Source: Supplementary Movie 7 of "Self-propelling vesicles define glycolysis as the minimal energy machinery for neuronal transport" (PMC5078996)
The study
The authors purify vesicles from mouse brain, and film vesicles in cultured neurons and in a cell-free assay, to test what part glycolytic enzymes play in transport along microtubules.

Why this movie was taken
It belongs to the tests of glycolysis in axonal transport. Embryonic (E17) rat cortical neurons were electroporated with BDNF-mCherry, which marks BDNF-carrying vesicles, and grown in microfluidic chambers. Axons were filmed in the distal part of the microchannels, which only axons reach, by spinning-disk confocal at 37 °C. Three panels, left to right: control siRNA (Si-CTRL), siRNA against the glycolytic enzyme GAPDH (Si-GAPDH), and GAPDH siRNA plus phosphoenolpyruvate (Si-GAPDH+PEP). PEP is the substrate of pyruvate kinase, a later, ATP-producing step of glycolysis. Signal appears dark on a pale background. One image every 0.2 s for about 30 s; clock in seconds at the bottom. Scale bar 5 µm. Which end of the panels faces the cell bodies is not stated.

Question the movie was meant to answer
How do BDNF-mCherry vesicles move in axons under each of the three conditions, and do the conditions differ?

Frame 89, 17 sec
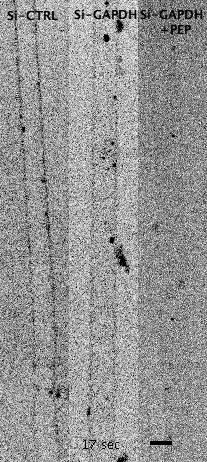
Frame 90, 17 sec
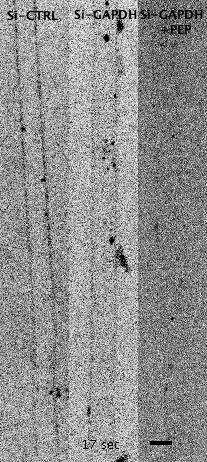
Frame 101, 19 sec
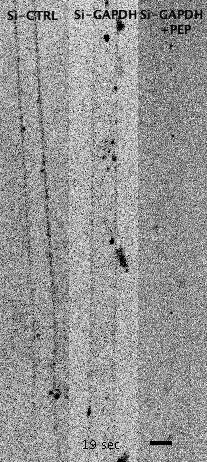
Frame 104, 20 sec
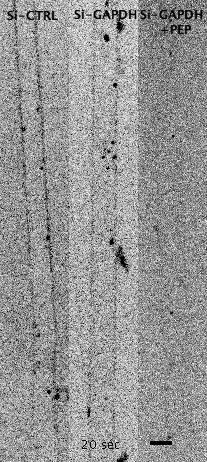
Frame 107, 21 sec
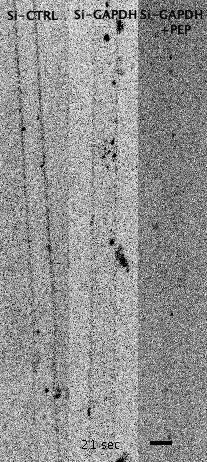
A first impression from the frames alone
Two distant vesicles in the GAPDH-depleted axon travel the same way at nearly fixed spacing, then stop together. Seen: from about 17 to 25 s both vesicles move the same way by about 6 µm each. Their separation stays near 15-17 µm. The rear one lags by up to about 1.5 µm at 21-22 s, and its brief dash then restores the original spacing. Both are at rest by about frames 128-131. The off-path puncta of the cluster between them do not move with them, so whole-field drift does not explain it. Earlier (about 5-10 s) the same two vesicles moved toward each other, and the rear one was already creeping while the front one rested, so any coupling would be temporary. Inference: either one motor type runs both at the same ATP-limited speed, or both ride something that moves, such as a sliding microtubule, a long organelle or a stretching axon shaft. The notes recorded same-direction creeping but not the constant spacing or the shared stop. With only two vesicles, coincidence is quite possible.

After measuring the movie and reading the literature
Two slow vesicles only seem coupled
In one nerve fibre low in a sugar-burning enzyme, two cargo vesicles crept the same way for about eight seconds, but one was already moving before the other started, their speeds differed, and they did not clearly stop together, so the near-constant gap is most likely coincidence.

This is one pair of vesicles in one GAPDH-depleted axon. The test that would settle the matter, seeing whether the microtubule or shaft itself moves, cannot be run here. What can be tested is whether the two behave as if joined.

The first reader saw them creep upward from about 17 to 25 s at nearly fixed spacing, then stop together. The common direction and steady gap are real. From frame 86 to 121 each moved about 5 µm while their separation stayed between 15.7 and 17.2 µm. Off-path marks moved by at most one pixel, so this is not drift.

They did not move as one. The rear vesicle had been moving at 0.5 µm/s for some seven seconds while the front one sat still, and barely changed speed when the front one set off. Later the front ran at 0.93 µm/s while the rear made 0.43; when the rear dashed at 1.5 µm/s, the front had nearly stopped. Earlier they moved in opposite directions. Velocity correlation is less helpful than it first seemed: negative in frames 88-114 at every smoothing, of unstable sign over 86-121, and weakly positive over the whole track.

The shared stop is probably a mistaken identity. A punctum has been parked on the route since the first frame. The rear vesicle reaches it near frame 122 and merges with it in the image. From frame 128 a spot leaves on the far side and moves until about frame 138-140, some two seconds after the front vesicle stopped. That spot is dimmer than the mover was, so a swap is possible; then the two stops would be about one second apart.

A steady gap is also ordinary. Among vesicles in different panels, which cannot be coupled, 38 of 50 pairs had at least one stretch as steady, and 24% of stretches were, on average (19-29% when any one track is left out). This null is approximate and tests the spacing, not the shared direction.

Two separately driven vesicles whose runs overlapped is the best explanation, at about 85%. A moving track or a single ATP-limited speed is less likely but not excluded. Motor type, polarity and any role of GAPDH are untested. The source paper reports vesicle velocities and example kymographs and analyses no pairs (Fig. 4c; Supplementary Fig. 3). The nearest idea in print is cargo carried by moving microtubules; this pair gives it no support, and nothing new remains.

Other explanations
1. Both ride a moving microtubule, long organelle or stretching shaft (about 5%). Against: the rear moves alone first, opposite motion earlier, unequal speeds, 1.6 µm slip; a faint mark near the path between them moved only -1 px, but it may be channel-edge background, so this tests the shaft weakly. For: weak positive whole-movie correlation.
2. Same motor type at one shared ATP-limited speed (about 9%). Against: instantaneous speeds differ two-fold or more in f100-120. For: mean speeds over the window are nearly equal (5.0 and 4.8 µm in 7 s). Same motor type without equal speed is compatible with the main explanation. ATP was not measured.
3. Stage drift or focus shift (<1%): other marks moved 0-1 px.
4. For the shared stop only: the parked punctum was taken for the stopped rear vesicle (about 80%); an identity swap at the overlap, with stops about 1 s apart, is the alternative (about 20%).

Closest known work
Nearest to the first reader's idea: PMC13015778 (opened by passages), a hypothesis/review of cargo co-migrating with moving microtubules; this pair gives it no support. Nothing is left as new.
PMC5078996 (source, opened by passages): same movie; velocities only.
PMC6823667 (opened by passages): review; stationary cargo can impede moving cargo, and motors can switch track to bypass. Similar to the encounter with the parked punctum. It cites Che et al. 2016 (cargos slow when crossing stationary organelles), which I did not find or open.
PMC5132087 (opened by passages): different cargo groups move independently in the same axons; there two cargo types, here one.
PMC10823734 (opened by passages): vesicular glycolysis and distal axonal transport; no pair coupling in the passages read.
PMC10662051 (search abstract only): single vesicles with opposing motors run, pause and reverse without regulators.

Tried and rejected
Velocity correlation as a decisive test: r = -0.63 in f86-121 looked decisive, but its sign depends on smoothing, so it now carries little weight. Unconstrained two-spot fit after f122 locked onto background and gave false separations of 76-81 px; replaced by a constrained fit, kymograph and frames; the constrained fit also fails at f124-126. First null had traces that jumped between vesicles; redone with waypoints and checked by leaving out each track. Intensity did not settle identity at the overlap. Panel reuse: no identical panels; highest correlation 0.58. No repeated frames: adjacent differences 44-47.

